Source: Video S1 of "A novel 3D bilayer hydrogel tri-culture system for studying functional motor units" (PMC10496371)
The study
The authors build a motor unit (a motor neuron and the muscle fibres it innervates) in a dish from three mouse cell lines and test its structure and function. C2C12 myoblasts are differentiated into myotubes on a micro-molded gelatin hydrogel. Above them is a Matrigel layer containing IMS32 Schwann cells, and MN1 motor neurons are plated on top at low density. The MN1 cells are transfected with a plasmid carrying the red marker mApple and doxycycline-inducible factors that promote motor neuron differentiation.

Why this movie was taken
It is a live recording of the tri-culture, used to assess the myotubes on the micro-molded hydrogel and the nerve-muscle connection. It is a single bright-field view with no fluorescence shown and no labels in the frames. The authors located three motor neurons in this field by their mApple signal and marked them on a separate still, not in the movie. No added stimulus is mentioned. The culture day, frame interval and scale are not stated for this movie.

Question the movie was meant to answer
Do the myotubes move, and if so which ones, with what rhythm, and how does this relate to the positions of the motor neurons?

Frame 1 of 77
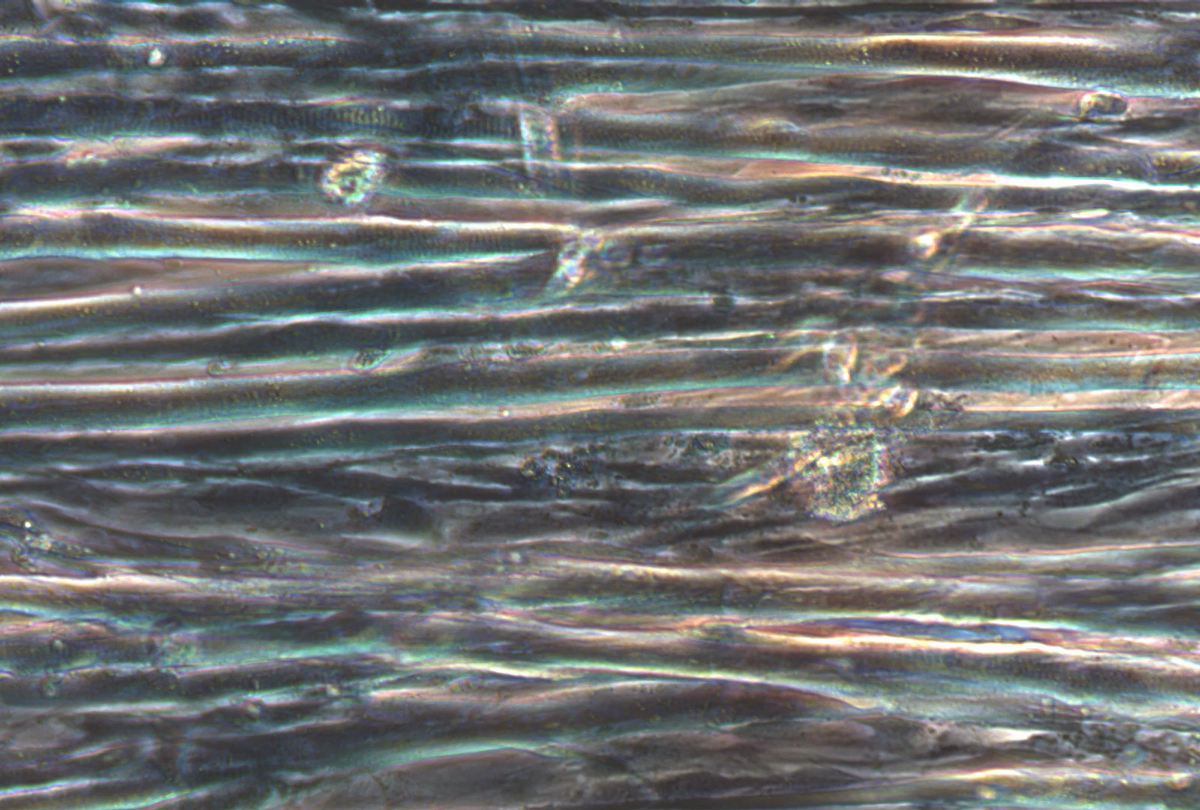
C2C12 myoblasts have fused into a sheet of long, parallel myotubes, aligned by the grooves of the molded gelatin. The myotubes run across the whole field without visible ends, and several in the upper part carry fine cross-banding, which suggests that their actin and myosin are already in register as sarcomeres and could shorten along the groove axis.

Above them, in or on the Matrigel, lie cells that ignore this alignment: a few rounded or angular bodies and slender oblique processes. These are probably Schwann cells or MN1 motor neurons, but without the mApple signal, shape alone cannot separate them. The granular clump among them is probably cell debris or an aggregate.

In a working motor unit, a motor neuron spike releases acetylcholine, the myotube membrane depolarizes, the sarcoplasmic reticulum releases calcium, and the sarcomeres shorten until calcium is pumped back. C2C12 myotubes in other cultures can also twitch spontaneously, so movement alone will not prove innervation. The more useful evidence is which myotubes move, whether neighbours share a rhythm, and whether the active ones lie beneath neurons.

For now the sheet looks structurally mature and largely intact, although the fibres beside the clump are thinner and less regular. One frame cannot show whether any myotube is contracting.

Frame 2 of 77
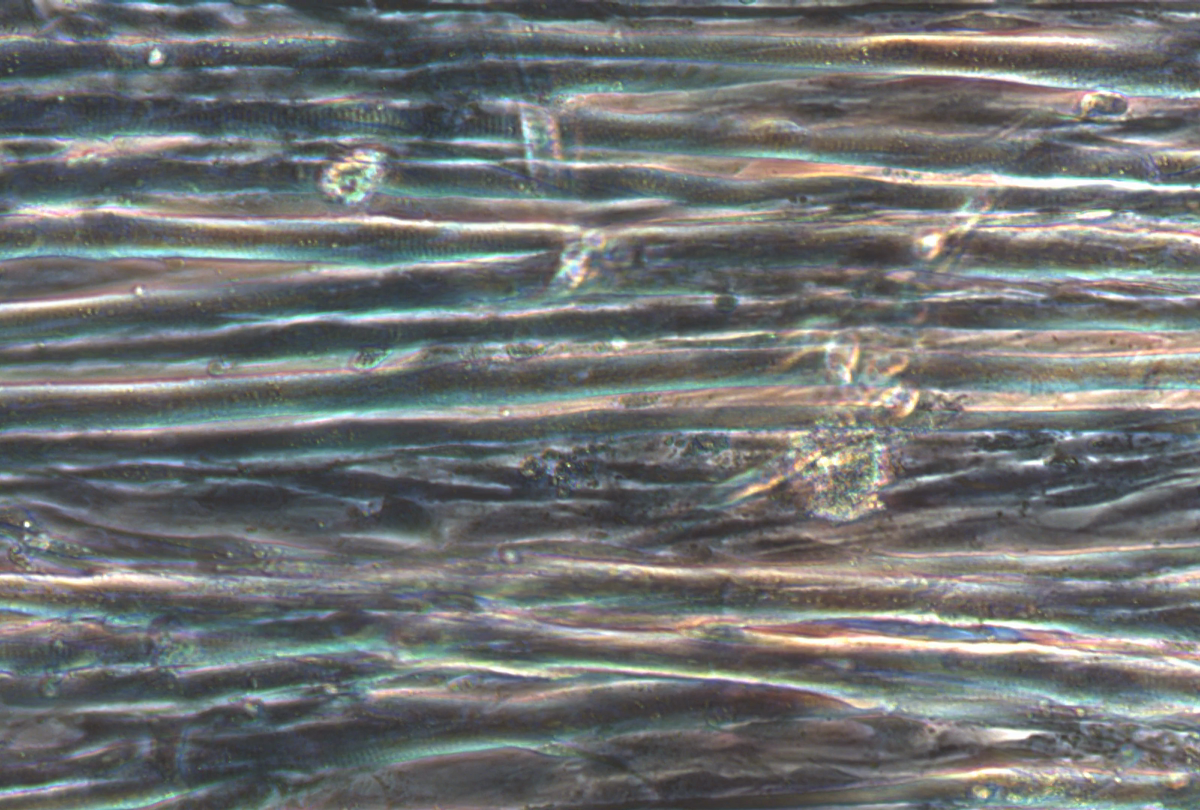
Myotubes in both halves of the sheet move together within this one step, pulling in opposite directions along the groove axis. The small bright cell with an oblique process slides one way over the upper myotubes, and the angular cell and the cells just above the granular clump slide the same way by smaller amounts. Several lower myotubes and the granules in them shift the other way. The clump, the rounded cell near the upper edge and the thin irregular fibres between the two groups hold their places, so a drift of the whole field is ruled out.

Sarcomeres shortening in two separate groups of fibres, or gelatin and Matrigel drawing both groups back after a contraction, would each produce this. Crawling is unlikely, because separate cells and fibres move in the same step. One step cannot tell pull from recoil: the recording may have opened during a contraction. Nothing yet shows a rhythm, or whether a neuron or the muscle's own excitability drives it.

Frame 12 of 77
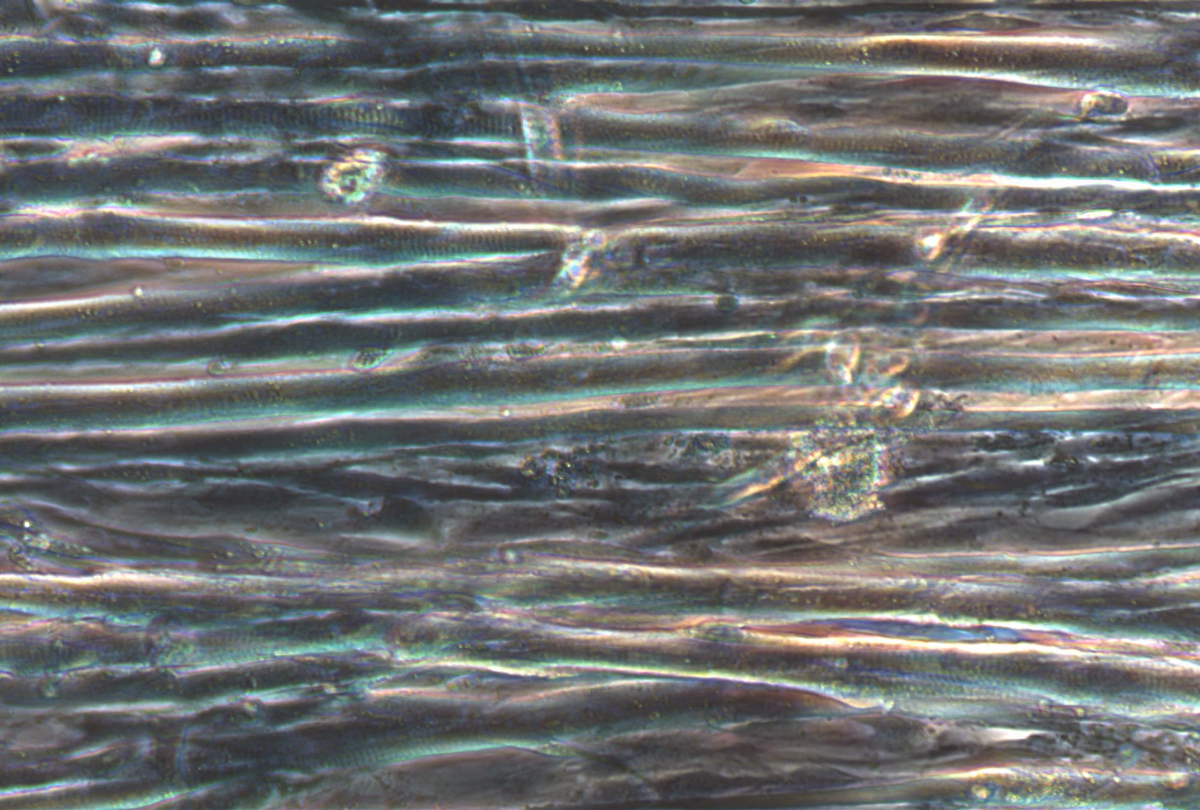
Two groups of myotubes contract together twice in this interval and relax fully each time. Around frames 4–5 and again at 8–9, the small bright cell, the angular cell and the cells above the clump slide along the upper fibres, while cross-banded myotubes in the lower half shift the opposite way and blur. By frames 6 and 10 they are back where they were at frame 3. The resting position is therefore now known: the movie opened during a contraction, and the step to frame 2 was recoil. The repeated return also argues against crawling.

The lower group is already well displaced at frame 4 while the upper group has barely started, so the lower fibres lead slightly. The clump and the thin fibres between the groups stay fixed.

At frame 11 the fibre just below the thin, irregular ones twitches alone. A small rounded body on it slides along the axis and blurs, then is nearly back at frame 12. Cross-bands are clearest in the resting frames, as calcium is pumped away and the gelatin restores fibre length. Neuronal drive and spontaneous discharge both remain possible.

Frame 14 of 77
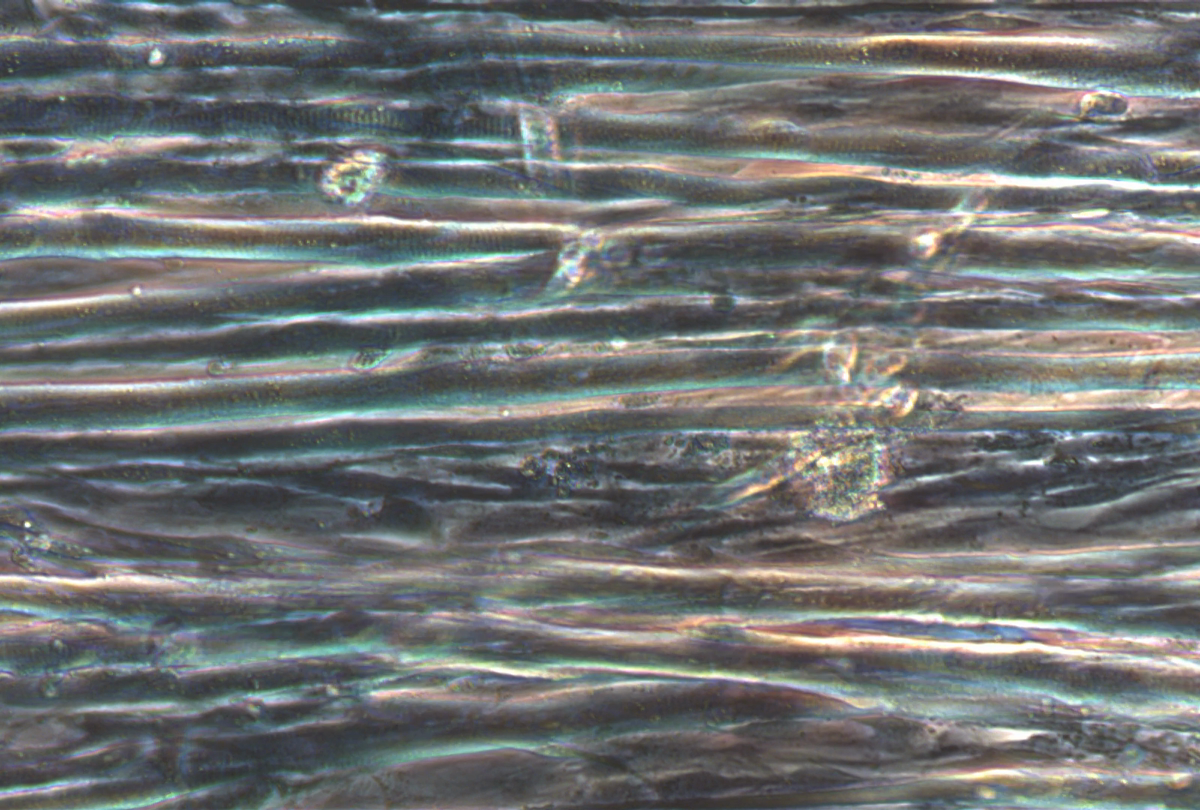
Both groups of myotubes contract again after a brief rest, and this is a strong, synchronous twitch. At frame 13 everything sits at its resting position. At frame 14 the small bright cell, the angular cell and the cells above the clump are all dragged along the upper fibres, the bright cell farthest. The lower myotubes shift in the opposite direction and their cross-bands blur, and the fibre just below the thin, irregular ones also begins to change. The clump, the rounded cell near the upper edge and the thin fibres between the groups stay put.

The same cells move in the same direction as in the two earlier twitches, so the same fibres are being recruited. Two groups separated by motionless fibres would not be expected to start together if one simply pulled the other through the gel. A shared neuronal input or electrical continuity between fibres outside the field fits better, but neither is visible here. Relaxation is not yet seen.

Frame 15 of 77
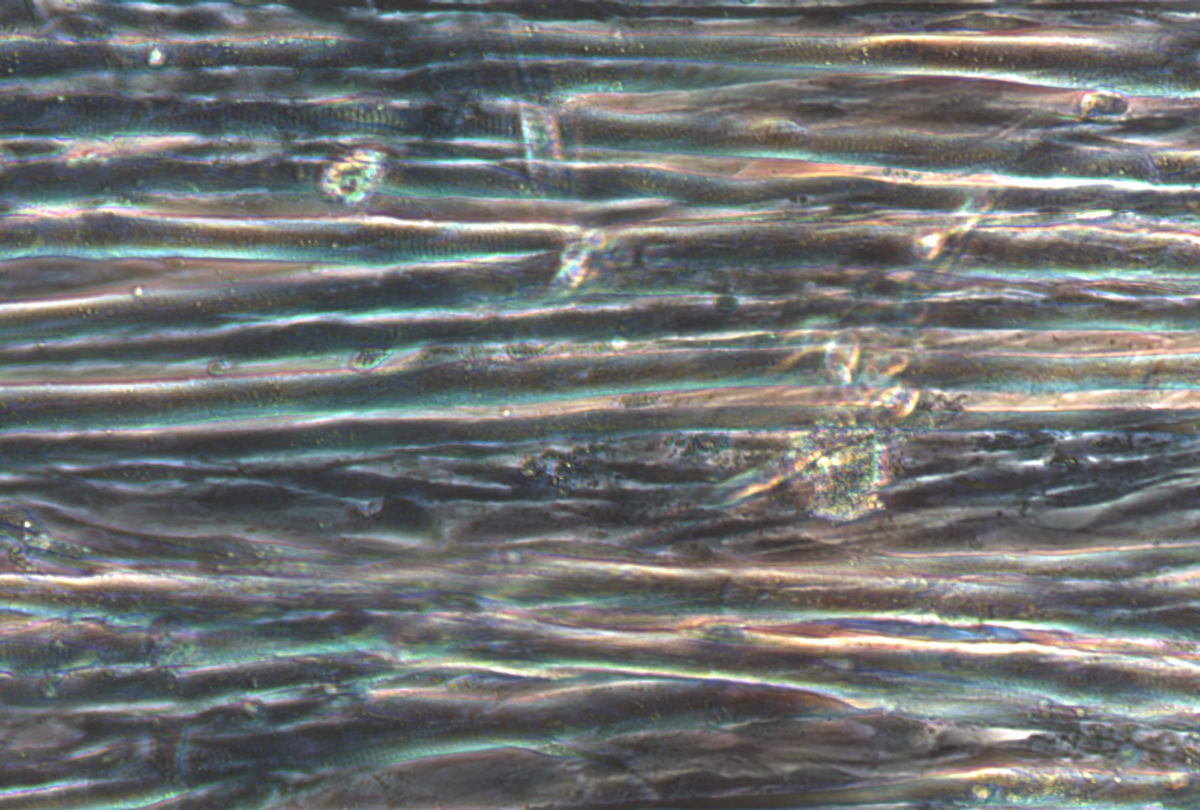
Both groups relax within this single step, so the contraction at the previous frame was a brief twitch. The small bright cell slides back about nine-tenths of the way to its resting place, and the angular cell and the cells above the clump follow. The lower myotubes return in the opposite direction and regain most of their banding. The clump and thin fibres have not moved.

Calcium re-uptake lets cross-bridges detach, and the stretched gelatin and Matrigel then pull the fibres back to length. The small residual displacement suggests that relaxation is almost, but not quite, complete.

The fibre just below the thin, irregular ones is out of step: its rounded body is still displaced and blurred while its neighbours recover. It is probably contracting slightly later, on its own trigger. The returns confirm muscle contraction over crawling, but do not show what started it.

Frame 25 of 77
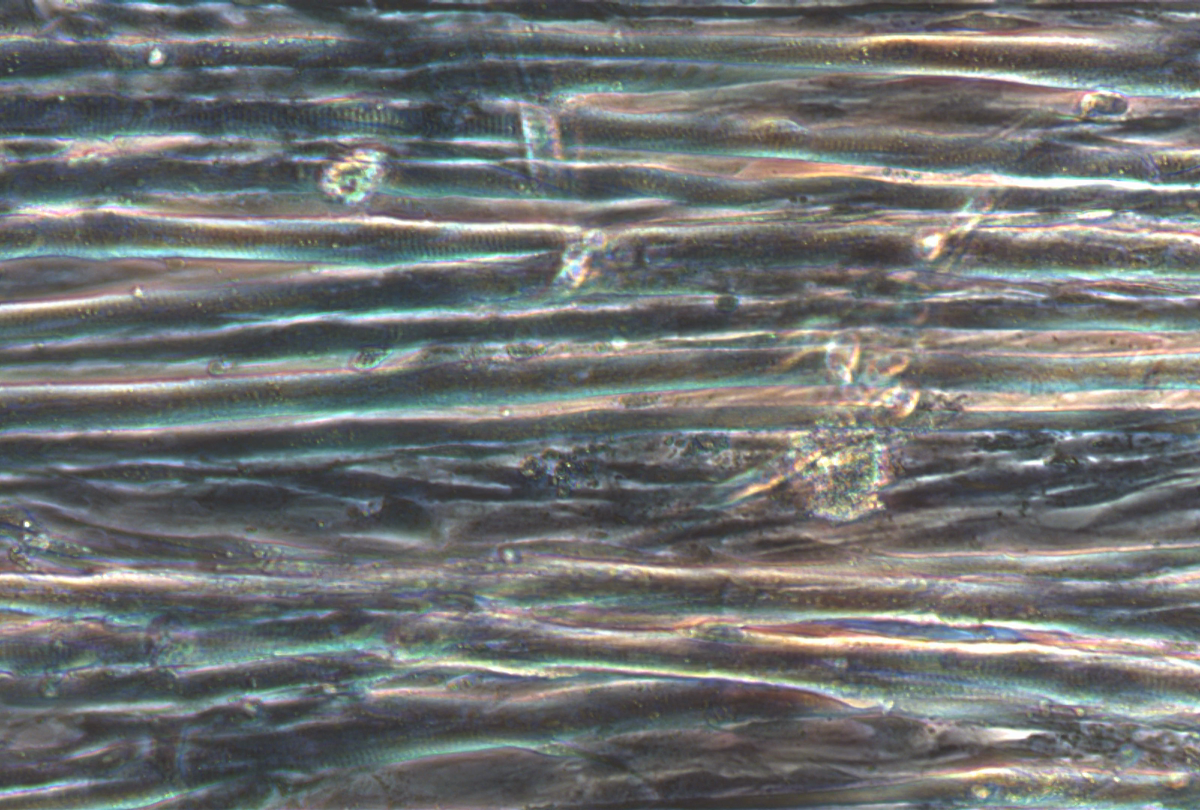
One lower fibre now shows a steady beat of its own, with a shared twitch of the two larger groups falling between its beats. In the fibre just below the thin, irregular ones, the rounded body slides along the axis by up to about half its own width and the granular streak smooths at frames 18, 21 and 24, recovering each time. These are three frames apart, and the earlier twitches at frames 11 and 14–15 fit the same spacing.

At frames 19–20 the upper group and the lower cross-banded myotubes contract together, the lower ones first and the upper ones most strongly a frame later. The rounded body stays at its resting place during this, although fibres on both sides are moving, so it is not simply dragged by its neighbours.

A regular beat in one fibre suggests a pacemaker-like discharge, either in the muscle membrane or in a neuron that reaches only this fibre. The larger groups must have a separate trigger. By frame 25 everything is at rest.

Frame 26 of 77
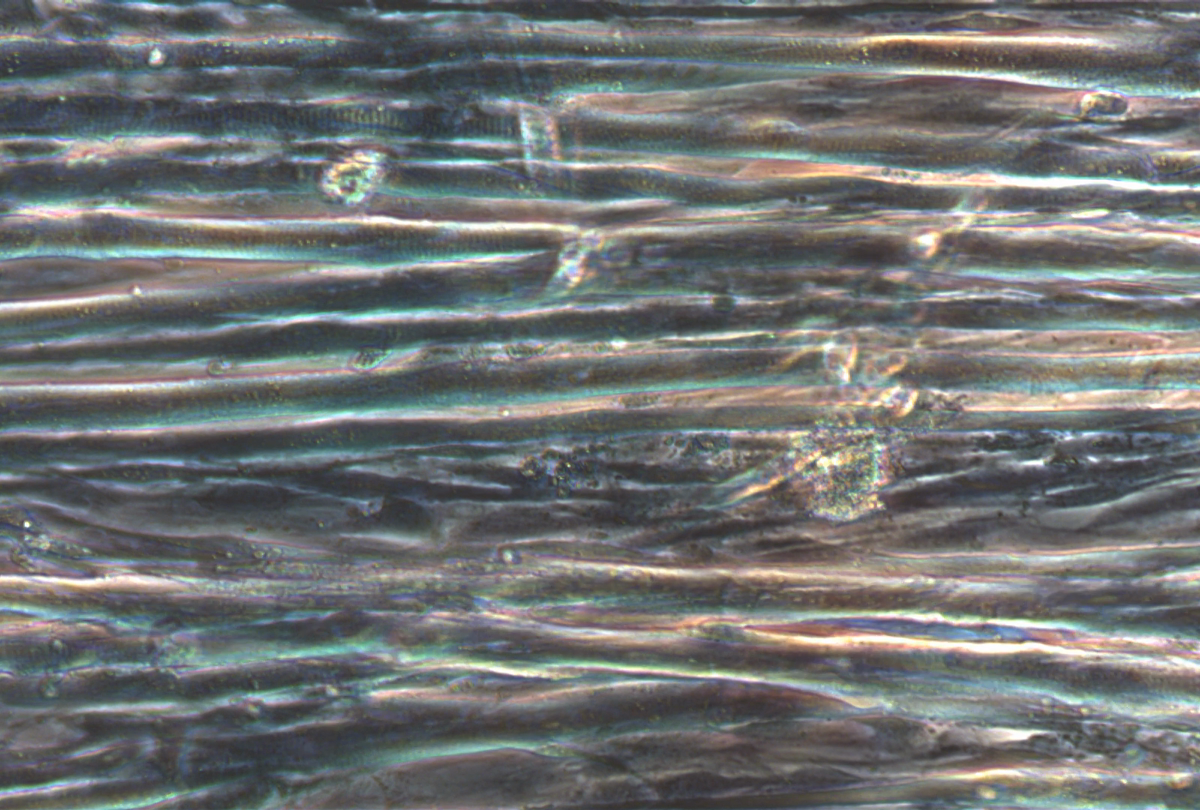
The upper group and the lower cross-banded myotubes contract strongly within the same step. The small bright cell is dragged along the upper fibres, the angular cell and the cells above the clump follow by smaller amounts, and the lower myotubes shift the opposite way, their banding blurring as contents move through focus. The clump and the thin fibres between the groups stay fixed.

The fibre just below the thin, irregular ones does not join at its rounded body, which stays sharp and in place two frames after its last beat. It lies next to strongly moving fibres, yet it is neither dragged nor triggered there. This makes it likely that its own twitches are active contractions, and that it runs on a separate clock.

The two larger groups again start together across motionless fibres. Common neuronal input, electrical continuity between fibres outside the field, or coupling through the gel could explain this. The fixed fibres in between make the last the weakest candidate. Relaxation is not yet visible.

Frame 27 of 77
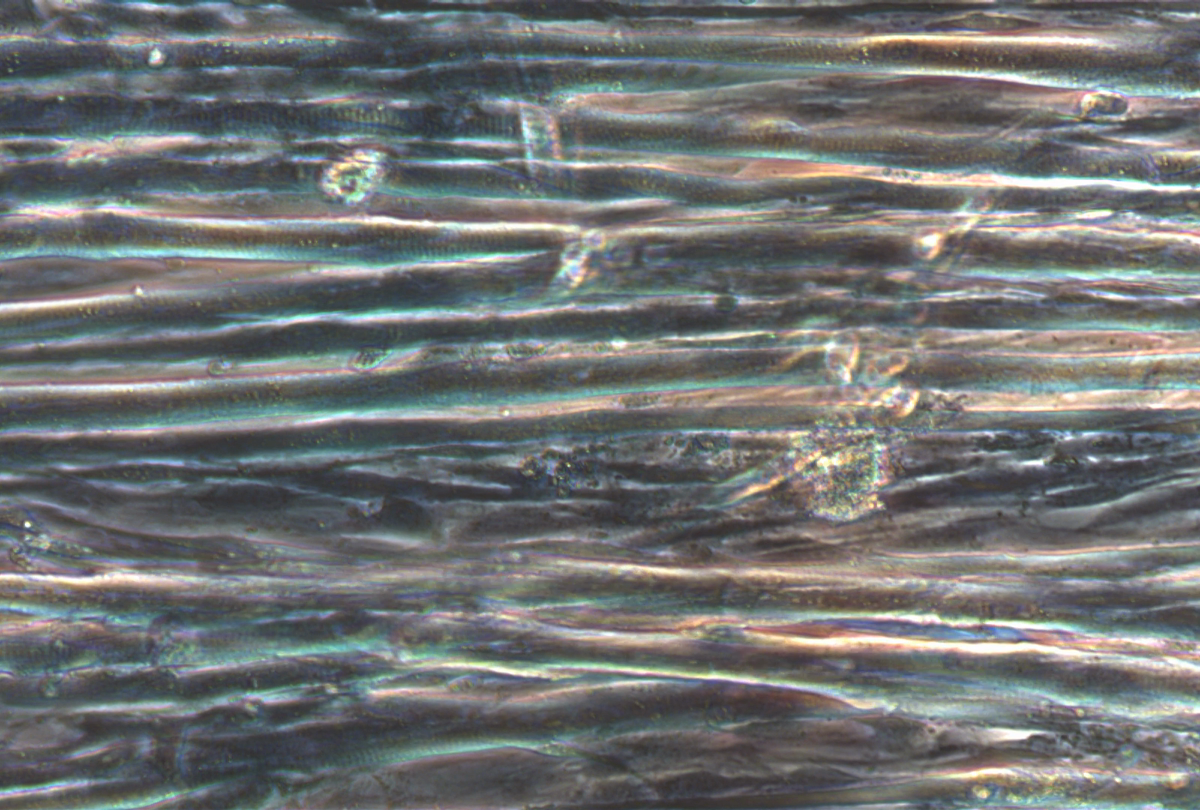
The two larger groups relax, and in the same step the fibre just below the thin, irregular ones takes its next beat. The small bright cell slides back most of the way to rest, the angular cell and the cells above the clump follow, and the lower cross-banded myotube regains its bands and granules. Calcium re-uptake and recoil of the gel explain this return.

Meanwhile that single fibre's granular streak smooths and its rounded body slides and fades, three frames after its beat at frame 24. The shared contraction one frame earlier did not visibly reset it, so it probably has its own pacemaker or its own neuronal input. Because the body was in its resting place before and between earlier twitches, the smooth state is the contracted one.

The clump and the thin fibres stay sharp and in place, so refocusing of the field is unlikely. The alternation between groups argues against one trigger for the whole sheet.

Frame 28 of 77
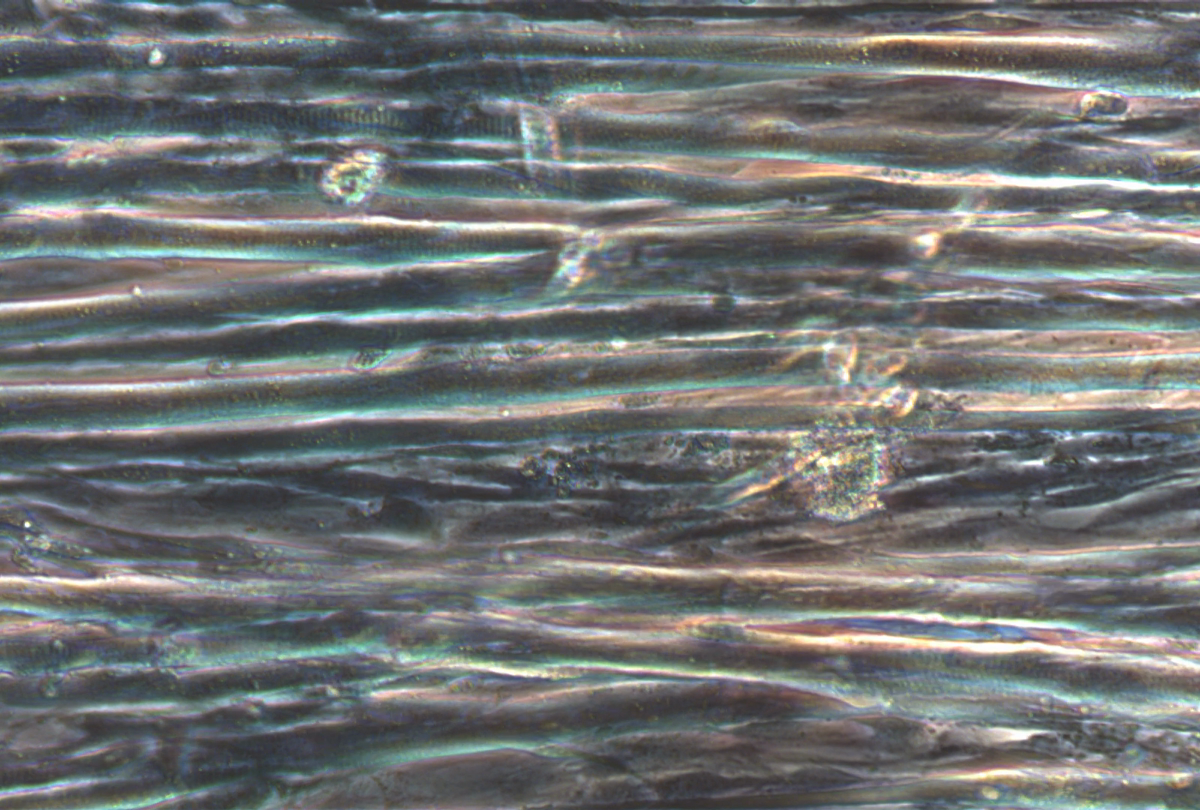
The two larger groups contract again only two frames after their last twitch. The small bright cell is dragged nearly as far along the upper fibres as at frame 26, with the angular cell and the cells above the clump following. The lower myotubes move at least as far as before, in the opposite direction, and the tapering fibre edge in the lower half blurs. The clump and the thin fibres stay fixed.

Because the fibres had almost fully relaxed at frame 27, this is a second separate twitch and not one long contraction. The membrane must have recovered its excitability, and the sarcoplasmic reticulum enough calcium, within that gap.

The fibre just below the thin, irregular ones is relaxing as the others contract: its rounded body is nearly back in place, though still softened. It therefore stays out of step. A paired discharge of a motor neuron, or a double spike in connected myotubes, could produce the closely spaced twitches; the movie cannot separate these.

